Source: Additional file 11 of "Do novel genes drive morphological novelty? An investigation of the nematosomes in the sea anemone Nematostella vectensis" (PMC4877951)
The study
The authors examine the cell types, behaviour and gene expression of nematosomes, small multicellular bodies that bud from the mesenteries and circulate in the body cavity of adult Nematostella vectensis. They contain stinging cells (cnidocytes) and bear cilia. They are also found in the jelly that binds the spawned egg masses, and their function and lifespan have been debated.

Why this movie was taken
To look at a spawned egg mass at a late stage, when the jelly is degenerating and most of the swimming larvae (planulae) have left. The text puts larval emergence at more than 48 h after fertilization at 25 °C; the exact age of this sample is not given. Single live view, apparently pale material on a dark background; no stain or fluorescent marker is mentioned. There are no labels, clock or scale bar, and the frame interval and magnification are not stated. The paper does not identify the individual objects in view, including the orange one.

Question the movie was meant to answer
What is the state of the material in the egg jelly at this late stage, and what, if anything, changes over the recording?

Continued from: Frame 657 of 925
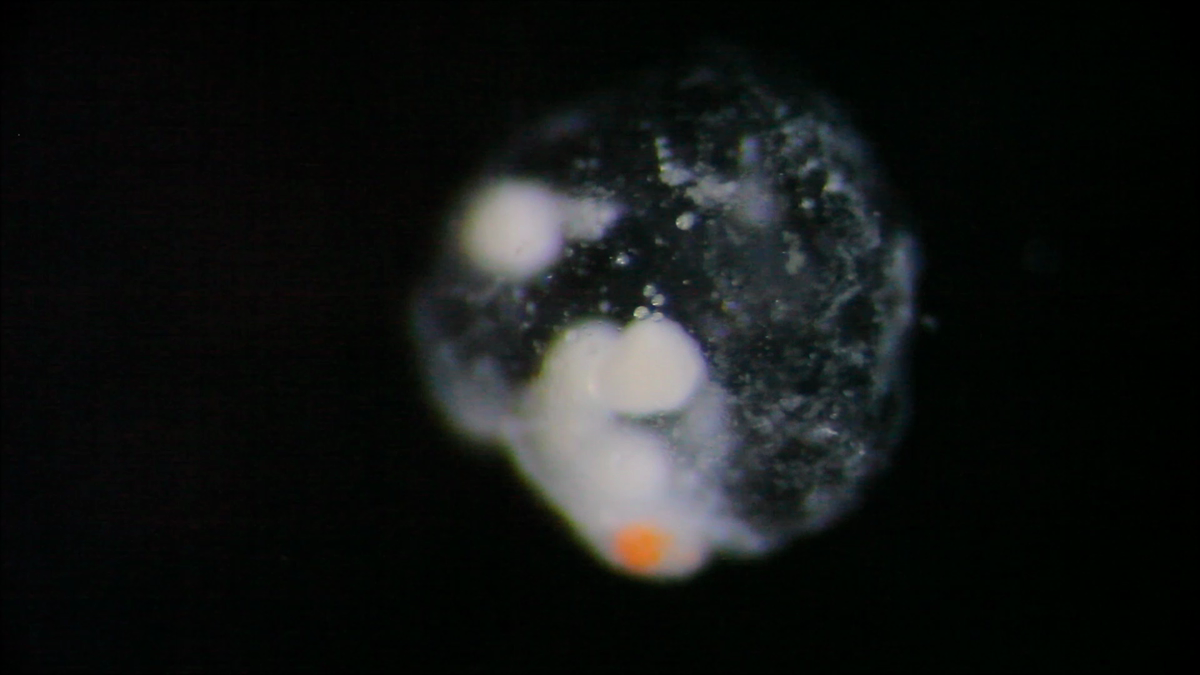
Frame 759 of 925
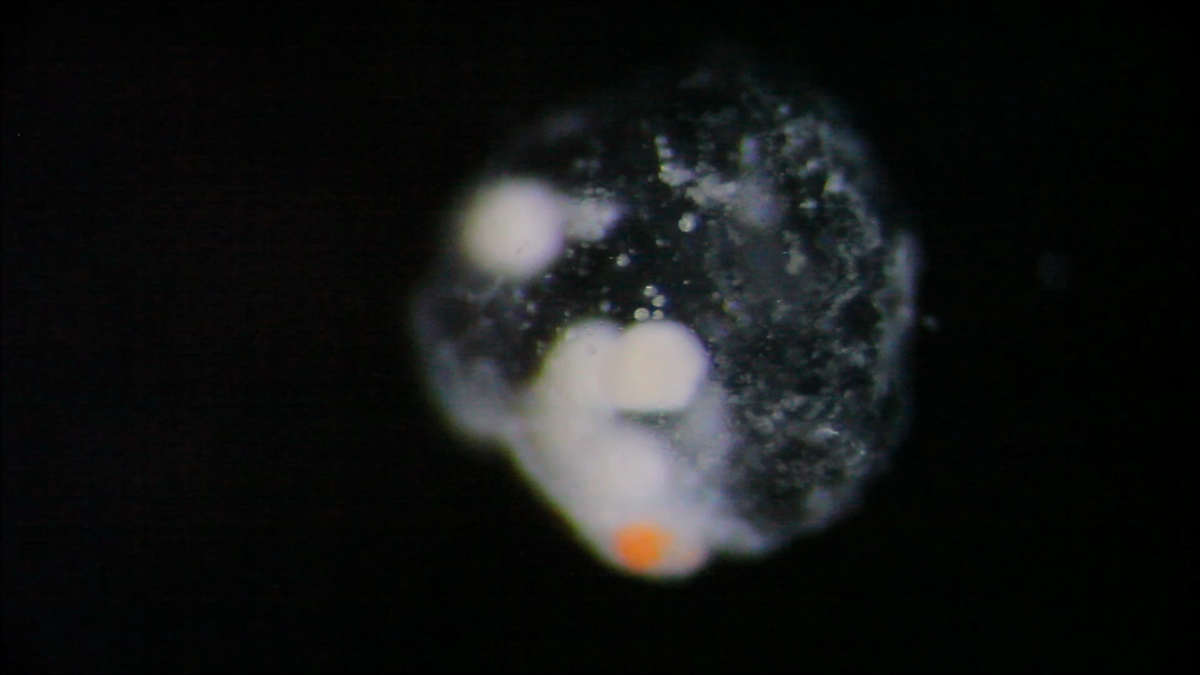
The held embryo or planula changes from a nearly smooth ball into a dome with a flat base. Its narrow top broadens and lowers slightly, its free side fills out, and its underside straightens to meet that side at a blunt corner. This resembles the outline at the start, so the body has now come back close to an earlier profile after passing through lobes and clefts. Slow turning of an irregular body, probably by cilia, explains such a return simply, but contraction followed by relaxation could also restore a resting shape. Nothing divides.

The lowest putative nematosome is fully visible again because the embryo's top draws back from it. It was therefore only overlapped, not engulfed or stuck to that surface, and the group of four hardly moves.

The neighbouring body's dark mark now keeps its place, so it shows no turning over this interval. Outside the jelly, a faint, out-of-focus round body shifts by about a fifth of the embryo's width while the egg mass hardly moves; it could be drifting or swimming, and its identity is unknown. The jelly and remaining large bodies look unchanged.

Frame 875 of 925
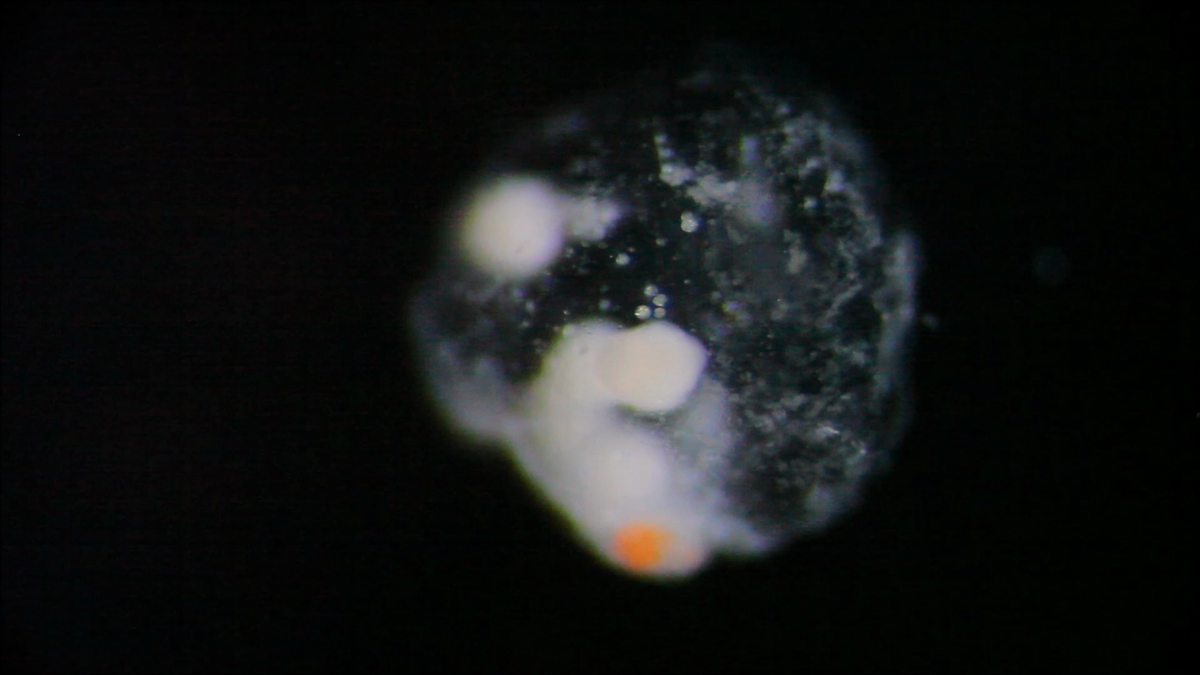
The held embryo or planula goes from dome to wedge again, so its flat-based outline was only a passing stage. Its upper free flank planes down first, leaving a blunt point about halfway up that side while the base is still flat. Only later does the underside bow outward, and the opposite end reaches slightly farther across its neighbour. A ridged, irregular body turning slowly, probably on its cilia, would bring its faces to the edge one after another like this. The bends in its outline have kept moving the same way along the rim, toward the nematosomes, which favours turning over contraction at fixed spots; a contraction wave that always runs one way remains possible. Nothing divides, and the body gets no nearer to leaving the cluster.

The neighbouring body's dark mark slides back away from the junction by about a tenth of the embryo's width, reversing its earlier shift, while the egg mass hardly moves. That body therefore probably rocks to and fro, under its own cilia or pushed by the embryo. The four putative nematosomes keep their formation beside the changing surface without swimming, though bright points still come and go on them. The jelly and the remaining large bodies look unchanged.

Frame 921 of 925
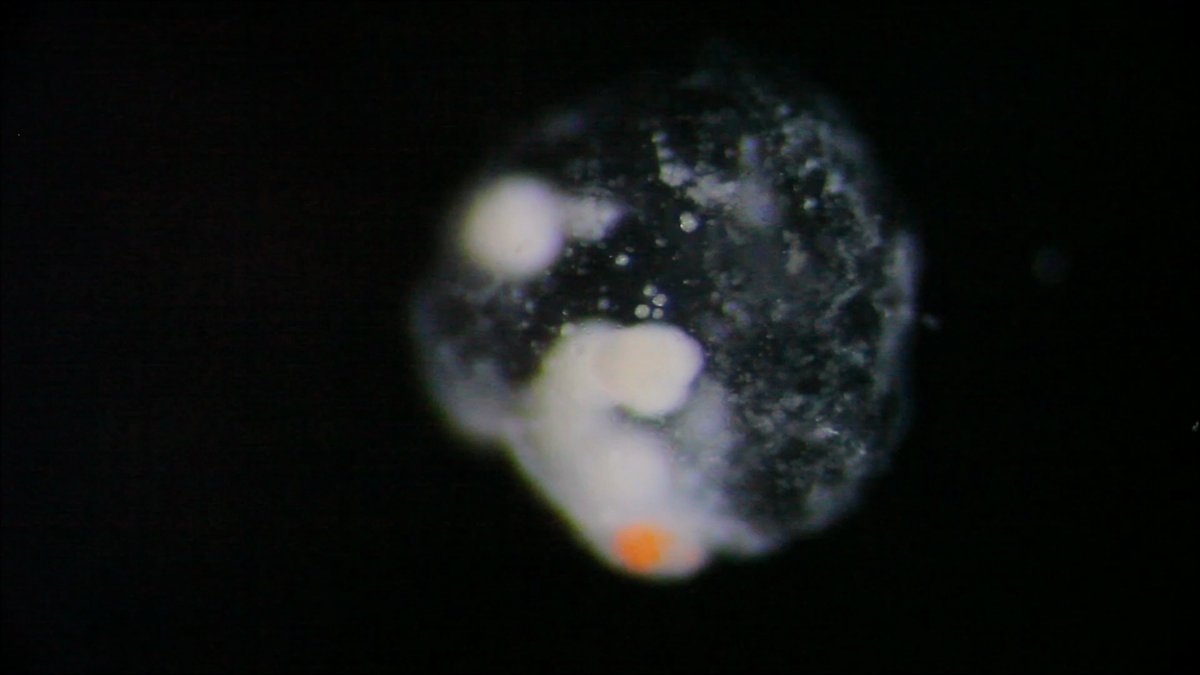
The held embryo or planula turns its wedge back into a lobed outline, so it is still active as the recording ends. Its rounded top broadens and flattens, the blunt point on its free flank swells into a rounded upper lobe, and late in the interval a shallow notch opens beneath it, above the bulging underside. This recalls the two-lobed flank seen earlier. Recurring lobes with no separation fit an irregular, perhaps malformed body turning slowly, probably on its cilia; a repeated wave of body-wall contraction remains possible, and cleavage stays unlikely.

The four putative nematosomes hold their arrangement beside it, and the neighbouring body's mark moves little over this interval.

Over the whole movie, then, the degraded jelly still retains nematosome-like bodies and at least one probably living embryo or larva, which never leaves, beside a second body that rocks slightly. The nematosomes' lack of travel does not show that they are dead: the jelly may hold them, and the changing bright points on their surfaces suggest slow turning on the spot, although their cilia cannot be resolved. The jelly itself shows no measurable further breakdown.

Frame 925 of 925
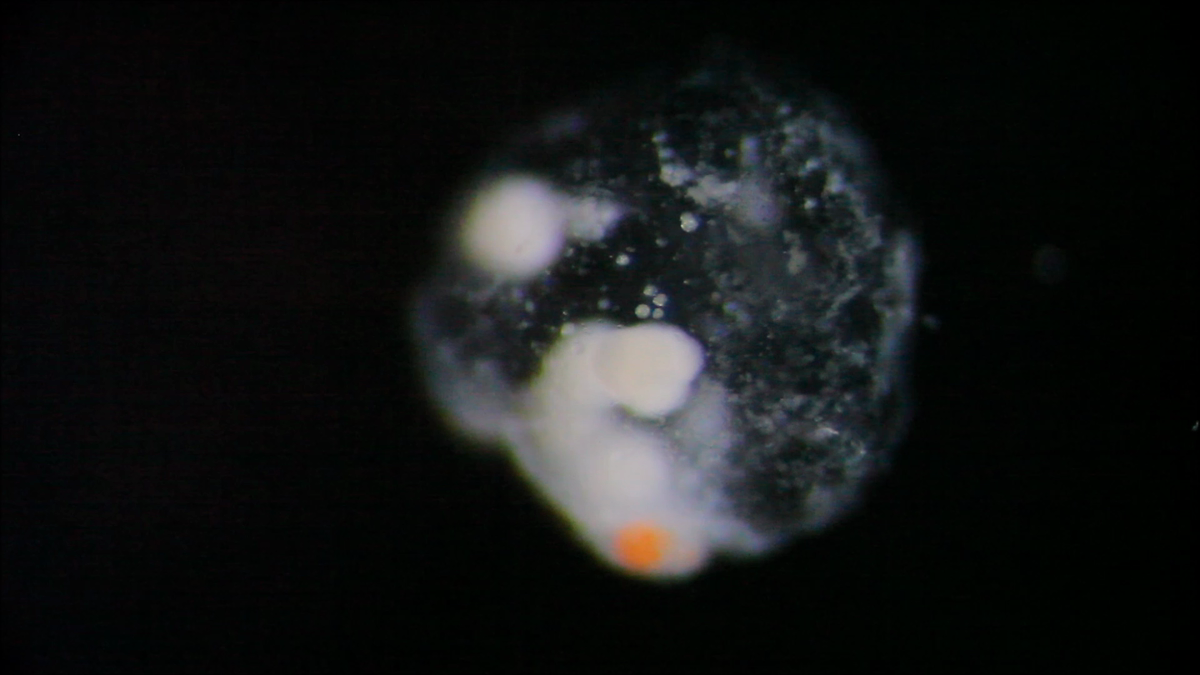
The held embryo or planula does not measurably change over these last four frames: it keeps its two-lobed flank and shallow notch, with no further sign of dividing or leaving. Its profile has changed over tens of frames throughout the movie, so this short pause does not mean it has stopped. The lack of any jump between neighbouring frames fits steady turning, probably by cilia, or slow body-wall contraction better than abrupt twitching. Because the frame interval is unknown, this cannot be turned into a real speed, and the two explanations stay unresolved.

The four putative nematosomes, the other large bodies and the jelly also hold their places, so the recording ends without showing the nematosomes swim or the matrix break down further.

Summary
A *Nematostella* female packages her eggs in jelly together with nematosomes, and ciliated planulae later swim out. Here the jelly is largely vacated and patchy but still holds its outline, with a few large pale bodies and small spheres that are probably nematosomes. Times are frame numbers because the interval is unknown.

One large body, probably a living embryo or larva, changes profile throughout without leaving the cluster. It goes from a flat-based dome (1) to a cleft, two-lobed form (129), loses the cleft (by 219), becomes lobed again (507), rounds up (657), returns to the flat-based dome (759) and ends two-lobed (925). Its grooves travel along the exposed rim in one direction, toward the nematosomes, and nothing separates, so cleavage is unlikely. An irregular body turning slowly, probably by cilia, fits best; a one-way wave of body-wall contraction remains possible.

A mark on the neighbouring large body slides toward the junction (323–507), stays there, then slides back (759–925), so that body probably rocks or is pushed. A fourth nematosome-like sphere emerges from behind its partner (from about 41) and swings below it to touch the embryo by 219, but none swims. A blurred body outside the jelly, possibly a free planula, crosses the field's edge between about 17 and 35.

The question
The movie answers this partly. The remnant keeps its boundary, its granular interior, several large bodies and the putative nematosomes, and these match closely between frames 1 and 925, so the jelly shows no measurable further breakdown. The clearest change is in one probable embryo or larva, best seen at 1, 129, 507, 759 and 925, with a smaller movement of its neighbour. The nematosome-like spheres keep nearly the same arrangement after the early shift of one pair (41 to 219), but bright points on their surfaces come and go within tens of frames, far more than on the debris nearby. The movie does not establish their identity, whether their cilia beat, what the orange body is, or the real speed of any change. The remaining large bodies could be alive or arrested.

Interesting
First, the active body may repeat a cycle. Its flat-based dome leads to a two-lobed form in 1–129 and again in 759–925, and its outline overall matches itself best about 840 frames later, although single poses give spacings from about 650 to 850 or more. With the one-way travel of its grooves, this favours turning over irregular contraction. My confidence is moderate, since only one incomplete repeat is seen and *Nematostella* planulae can change shape by muscle contraction (PMC13499137). Tracking a surface dye mark, with the frame interval known, would test it.

Second, this body is lobed and remains after most of its siblings have left, so it may be malformed or developmentally delayed. Confidence is low, because its age and history are unknown. Nuclear and actin staining, or following isolated bodies, would show whether it develops.

Third, the probable nematosomes stay in place beside a moving surface, yet the changing bright points suggest they turn slowly on the spot. Residual jelly may hold them while weak ciliary beating, or flow from the embryo, turns them. Confidence is high that they do not travel far, moderate that they turn, and low about the cause. High-speed imaging of cilia, tracer beads in the jelly, and releasing the spheres into the culture water would separate these.

